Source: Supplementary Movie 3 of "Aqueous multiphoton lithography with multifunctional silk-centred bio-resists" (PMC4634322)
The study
The authors scan a tightly focused femtosecond laser (800 nm, 120 fs pulses, 80 MHz, 60x oil objective) through water-based inks made of regenerated silk fibroin from Bombyx mori cocoons, with a photosensitizer or metal ions added, and test what can be written and how suitable the method is for biological settings.

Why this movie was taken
It belongs to the tests of laser processing with living organisms close by. The ink holds silk fibroin and gold ions ([AuCl4]-) and contains live Escherichia coli BL21; it was pre-exposed to incandescent light before use. The laser is directed to write a micro-wire. Single greyscale view, apparently transmitted light, with no fluorescent marker and no colour code. Typical settings given for this type of ink are 100 nm scanning steps and 1,000 µs exposure per point. No clock or scale bar is visible in the frames supplied; frame interval and real duration are not stated.

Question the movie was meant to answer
What happens in the ink where the laser is scanned, and what do the bacteria in the field do meanwhile?

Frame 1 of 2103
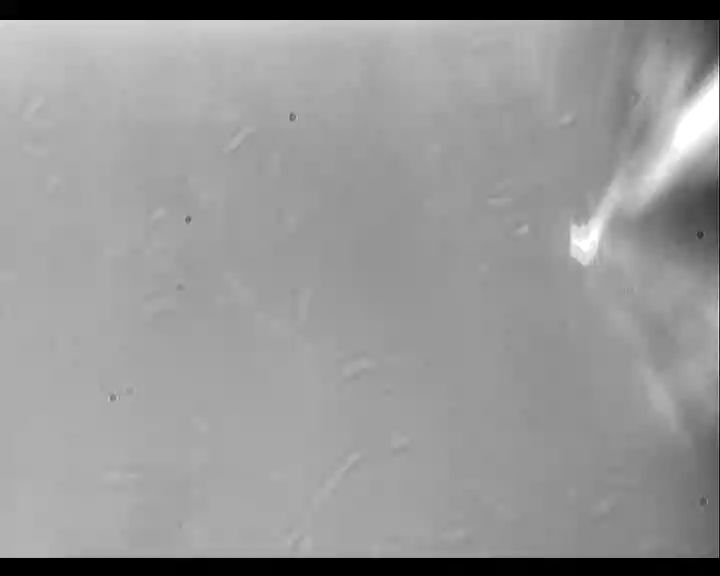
The system is a suspension of living Escherichia coli BL21 in water, silk fibroin and gold ions, and it is being tested for whether matter can be built beside cells without disturbing them. Fibroin is the silkworm's structural protein, rich in glycine-alanine repeats that pack into β-sheets and in tyrosines that can donate electrons or crosslink. At the laser focus, multiphoton absorption should reduce [AuCl4]- to metallic gold within a fibroin matrix. Pre-exposure to incandescent light probably supplied small gold seeds. Because absorption is confined to the focus, cells a few micrometres away should escape direct exposure, although heat, bubbles, radicals and the gold ions themselves could still harm them.

The bacteria are now scattered as intact, low-contrast rods, sharp or faint according to their depth in the ink. One long, thin profile may be a filament or cells joined end to end. They show no clustering around the intense spot and its flaring streaks at one side of the field, which could be laser light scattered by gold-rich material or an existing object; no distinct wire can be identified yet. A still cannot show motility or viability, and E. coli B strains are generally reported to lack functional flagella, so later jiggling or drift need not mean swimming.

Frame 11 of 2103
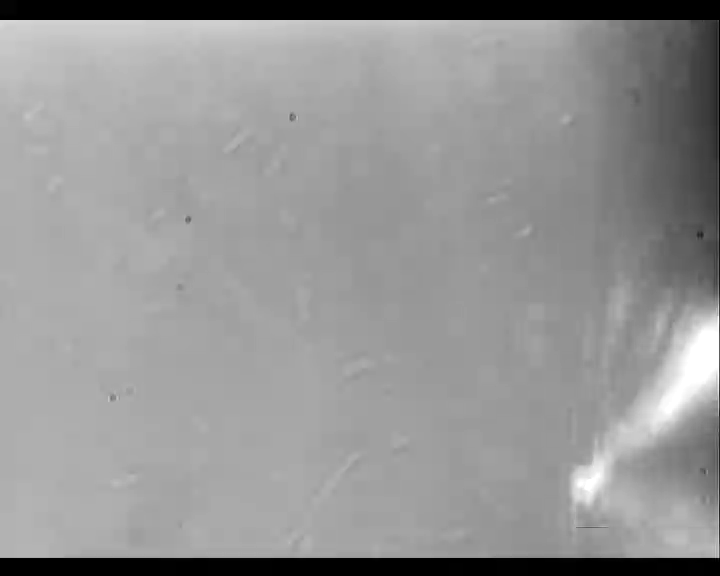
The bacteria hold their positions while the intense spot and its streak travel together, at an even pace, along a straight path past them toward the edge of the field. The surrounding cells are not carried along, so the specimen as a whole did not move, and my earlier idea of an existing object lying still in the ink no longer fits. A repositioned laser focus with scattered light is one reading; a reflective object moving through the ink is another. No persistent line marks the path, so this sweep gives no evidence of gold or fibroin deposition.

Several short rods tilt slightly, including the pair nearest the spot's starting position, while the long thin profile stays put. Small uncoordinated turns like these probably reflect Brownian rotation; nothing resembles directed swimming or a shared flow. One faint rod close to the far end of the sweep can no longer be made out, but glare covers that place, so its fate is unknown.

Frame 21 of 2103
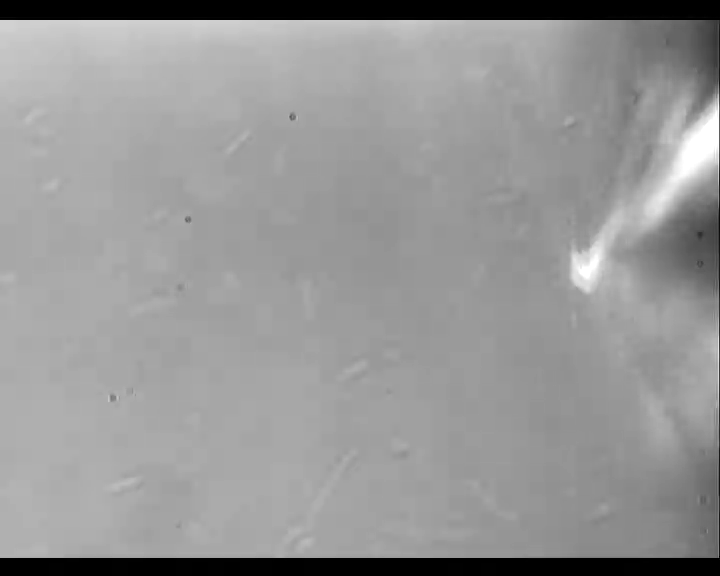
The bright focus reverses and retraces its own line past the bacteria, which stay where they are. It turned at the edge of the field and climbed back at the same even pace. Repeated travel along one line suits a steered laser focus better than an object drifting in the ink. Only a short faint mark trails it, and no continuous line stays behind, so any gold reduced within fibroin is still too sparse to see, or none has formed.

With the glare gone, an intact rod is visible near the turning point, probably the cell whose fate I could not judge. The scan therefore did not visibly lyse or expel it, though viability is untested. Farther up the line, one short rod almost fades while others sharpen, probably from small depth changes or tumbling, although the coarse compression of these opening frames blurs faint cells too. The long profile remains in place; no shared flow or flight from the focus appears.

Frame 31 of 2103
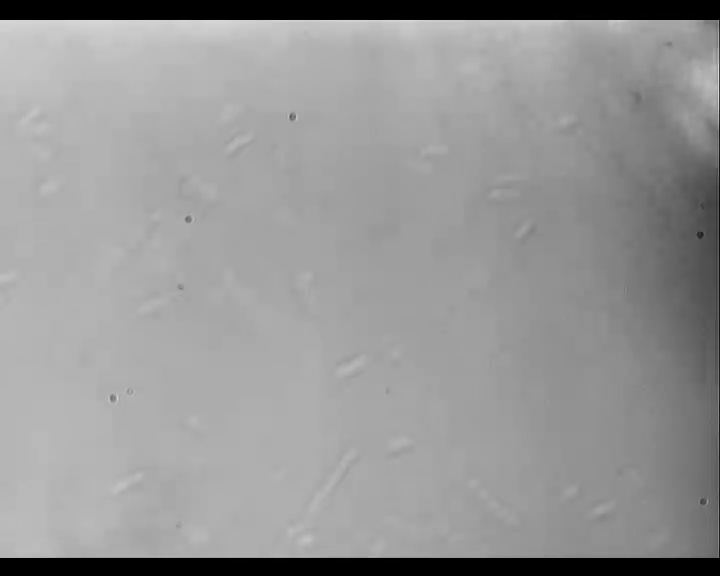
The bright focus finishes its return pass and leaves the field, and the bacteria beside its line remain whole rods in place. It reaches the field's edge and then only diffuse glare remains, so the source has either travelled out of view or dimmed. The retraced line is now clear of glare and carries no continuous thread, and the short mark that trailed the focus is gone. It was probably scattered light rather than deposit. Any gold reduced within fibroin remains below what this contrast can show, or this sweep was positioning rather than writing.

The short rod that had nearly faded is distinct again, which supports a small depth change or tumbling over damage. Another cell, roughly a body length from the line, turns from a compact profile to an elongated one, probably by Brownian rotation. The close pass caused no visible lysis, expulsion or bubble, though an intact outline does not prove that a cell is alive.

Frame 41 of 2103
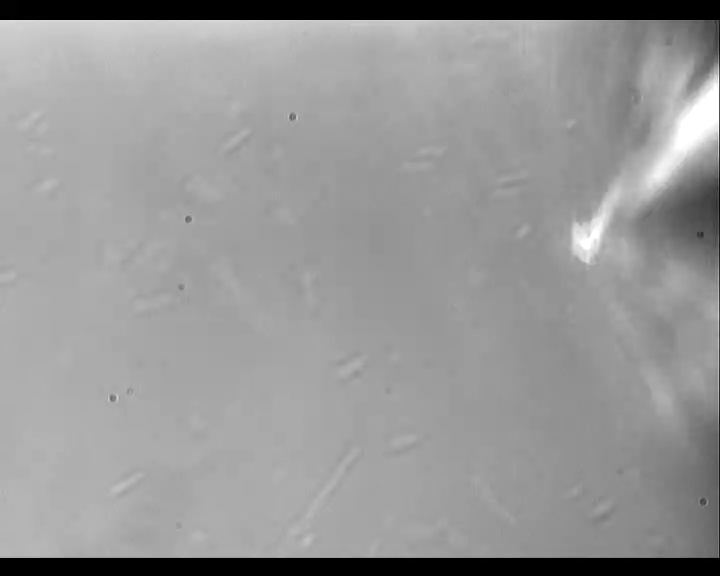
The bright focus re-enters and begins another straight pass among the bacteria along the same line. Its return on the same course and at the same pace as before strengthens the case for a steered laser. The spot does not visibly grow as it moves and no bubble forms. No distinct thread remains behind it, so there is still no visible sign that gold has been reduced within fibroin, although the glare hides one side of the path.

The cell about a body length from the path, toward the far end of the line, keeps its elongated profile. A single rod that lies one to two body lengths to the side becomes compact as the focus draws level with it, much as it looked when the focus was first seen there. It probably tipped toward end-on through Brownian rotation, since distant cells change profile too; weak local heating, optical torque or the changed lighting near the focus cannot be excluded. It is not expelled, and the adjacent paired rods stay together, so no strong flow or attraction toward the focus is evident.

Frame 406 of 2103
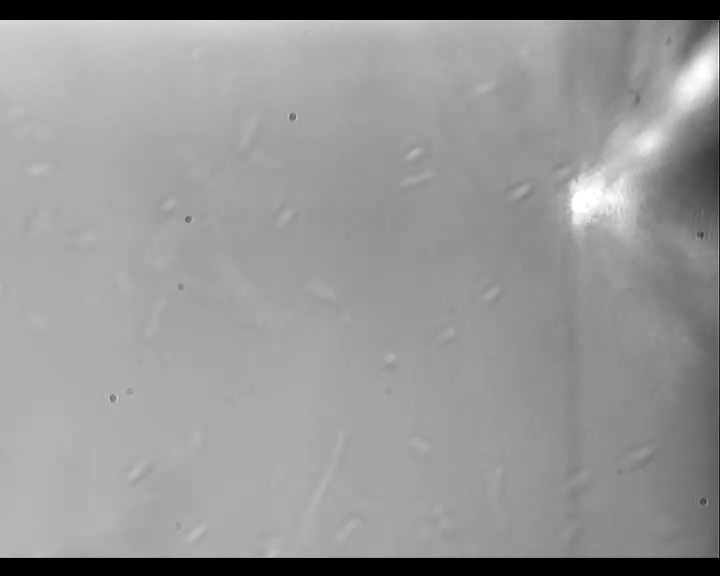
The repeated laser passes have now left a lasting structure in the ink: a faint, straight, darker line lies along the scan path and remains visible even when the focus is at the far end or out of view. It first became detectable near frame 200, about 2% darker than the ink, and has reached about 5% after some ten round trips. The focus has probably been reducing [AuCl4]- to gold particles held in fibroin, with each pass adding to what is there. Gold would absorb and scatter the transmitted light, although fibroin that is only crosslinked or densified could also darken the line. The broader, grainier flare at the focus fits scattering from such material. The early sweeps were therefore more likely writing below visible contrast than merely positioning.

The bacteria have shifted and turned in varied directions, as expected of Brownian motion over many passes. Rods remain whole beside the line, including one almost touching it, and the long profile has stayed nearby but bent slightly. No cells gather at the line or clear away from it, and no bubble is visible. Viability remains untested.

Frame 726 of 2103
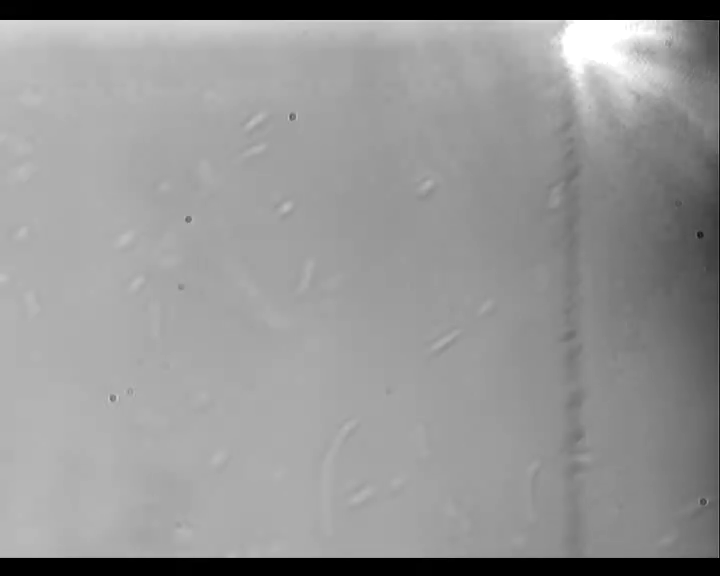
The repeated passes have built the faint line into a denser, unevenly grainy wire, about twice as dark as before and only slightly broader, as expected if reduction of [AuCl4]- continues where gold already sits in fibroin. From about frame 577, round dark bodies with bright rims, up to about a rod's length across, appear on the wire just after the focus has passed and shrink over roughly ten to twenty frames. They are probably microbubbles raised by laser-heated gold; bubbles on heated gold-coated or similar plasmonic structures also dissolve gradually once heating stops (PMC4685194). Small dark knots remain at several of these places, so a knot may be gold or fibroin gathered at a bubble, though uneven growth or trapped cells are also possible.

A rod touching the wire changes angle when the focus passes but keeps its pose between passes, while more distant rods turn only gradually. This weakens my purely Brownian explanation for cells this close: optical torque, local heating or bubble-driven flow probably nudges it, and it may be partly stuck to the wire. Another rod lies across the wire's lower part.

Elsewhere the bacteria remain whole and dispersed, with no broad cleared zone. The long profile has bent into an arc, which suggests a flexible filament or chain; viability is still untested.

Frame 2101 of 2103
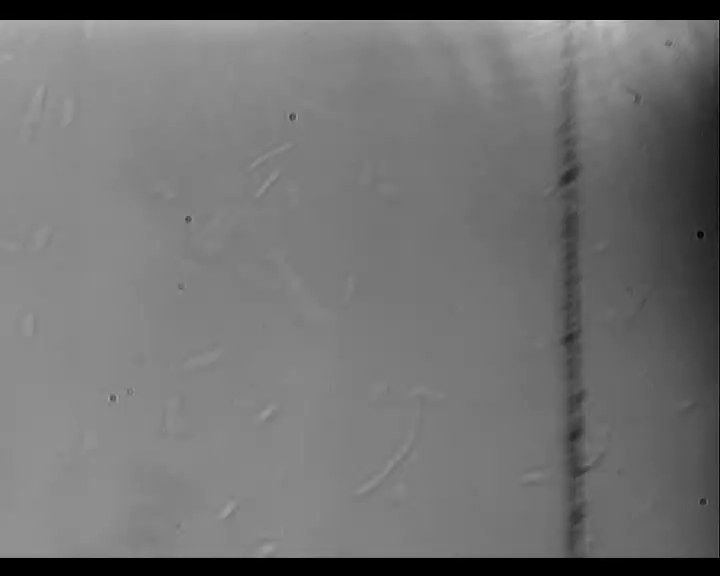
The repeated passes have consolidated the grainy line into a dense wire running the full length of the field. It has darkened from about 10% to about 34% against the ink beside it while its width hardly changed, and this continued steadily even after the lighting dimmed around frame 830. That is expected if [AuCl4]- keeps being reduced onto gold held in fibroin at the focus; the growth shows neither a stall nor a runaway. Several dark knots persist near their earlier places, so much of the early unevenness has been built in. Transient round bodies, probably microbubbles, again swelled on the wire after passes and shrank, most clearly between about frames 789 and 980.

The wire has captured cells. A long, curved cell beside its lower part touched it by about frame 765 and stayed anchored by one end. A probable bubble swelled at the anchor around frame 870, and the cell's free arm vanished between frames 897 and 917. A dark curved profile then projected from the opposite side from about frame 1000 until now. It is probably the same cell dragged across or folded, but breakage cannot be excluded. The rod that touched the upper wire is still fixed there, against one of the darkest knots, even after the largest probable bubble formed over it near frame 961.

Away from the wire, rods on both sides remain whole and the arc-shaped filament has shifted and re-bent. Visible damage thus appears local, though viability is still untested.

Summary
The system is live *E. coli* BL21 suspended in aqueous silk fibroin with gold ions, in which a femtosecond focus probably drives reduction of [AuCl4]- to gold held by fibroin. The focus sweeps back and forth along one line about once every 40 frames, roughly 50 round trips in all. It leaves nothing visible by frame 41; a faint line is detectable near frame 200 and is about 5% darker than the ink by frame 406, 10% by 726 and 34% by 2101. Its width hardly changes after it becomes grainy, and the darkening is close to steady, so the wire grew by accumulation over many passes. From about frame 577 to 980, round bodies that swell after the focus passes and then shrink are probably microbubbles on heated gold. Bacteria away from the wire remain dispersed, whole rods whose displacements grow roughly in proportion to time with little net drift, as in Brownian motion. At the wire, one rod turns as the focus passes and ends fixed at a dark knot, and one long cell is caught, loses its free arm, and is probably what remains as a curved projection. Real durations are unknown.

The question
The movie answers partly. It shows clearly that a fixed wire forms where the laser repeatedly scans. It does not show the wire's composition; gold in fibroin is inferred from the ink. The bacteria neither gather at the line nor leave a broad cleared zone, and no strong flow sweeps the field. Rods with intact outlines remain on both sides in frame 2101. Effects on cells are local but real: at least two cells that touched the wire were held by it, probable bubbles formed at both attachment points, and the long cell may have been broken or folded. Whether any cell is alive cannot be judged: no division or directed swimming was seen, and there is no viability marker or unscanned control.

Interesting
Probable microbubbles may decide where knots form and cells are damaged. They appear only after gold-like contrast has built up. The paper's cell-free silk/gold movie at about 3.5 mW·μm-2 shows similar round bodies on a wire, so bacteria are not needed for them. In the present movie knots remain at several of their sites. Confidence that they are bubbles is fairly high; that they cause the knots is moderate. Lower the power or degas the ink, and see whether knots and cell capture disappear.

The wire traps cells. The upper rod and the long lower cell can be followed from contact to fixation, but whether they adhere to gold, are embedded in fibroin or are pulled in by bubble-driven flow is unknown. Label membranes, add a viability dye, and use electron microscopy with elemental mapping.

The steady darkening gives no clear sign of the acceleration expected if early gold catalysed its own growth, although darkness is not a direct measure of gold mass. Confidence is low to moderate. Measure gold per pass, with and without the light pre-exposure that may supply seeds.

Long, filament-like cells are present from frame 1, before the wire. Gold or light stress might have blocked division, or these may be chains or an ordinary minority. That they exist is fairly certain; the cause is not. Stain membranes and DNA, and compare cells with and without gold and pre-exposure.

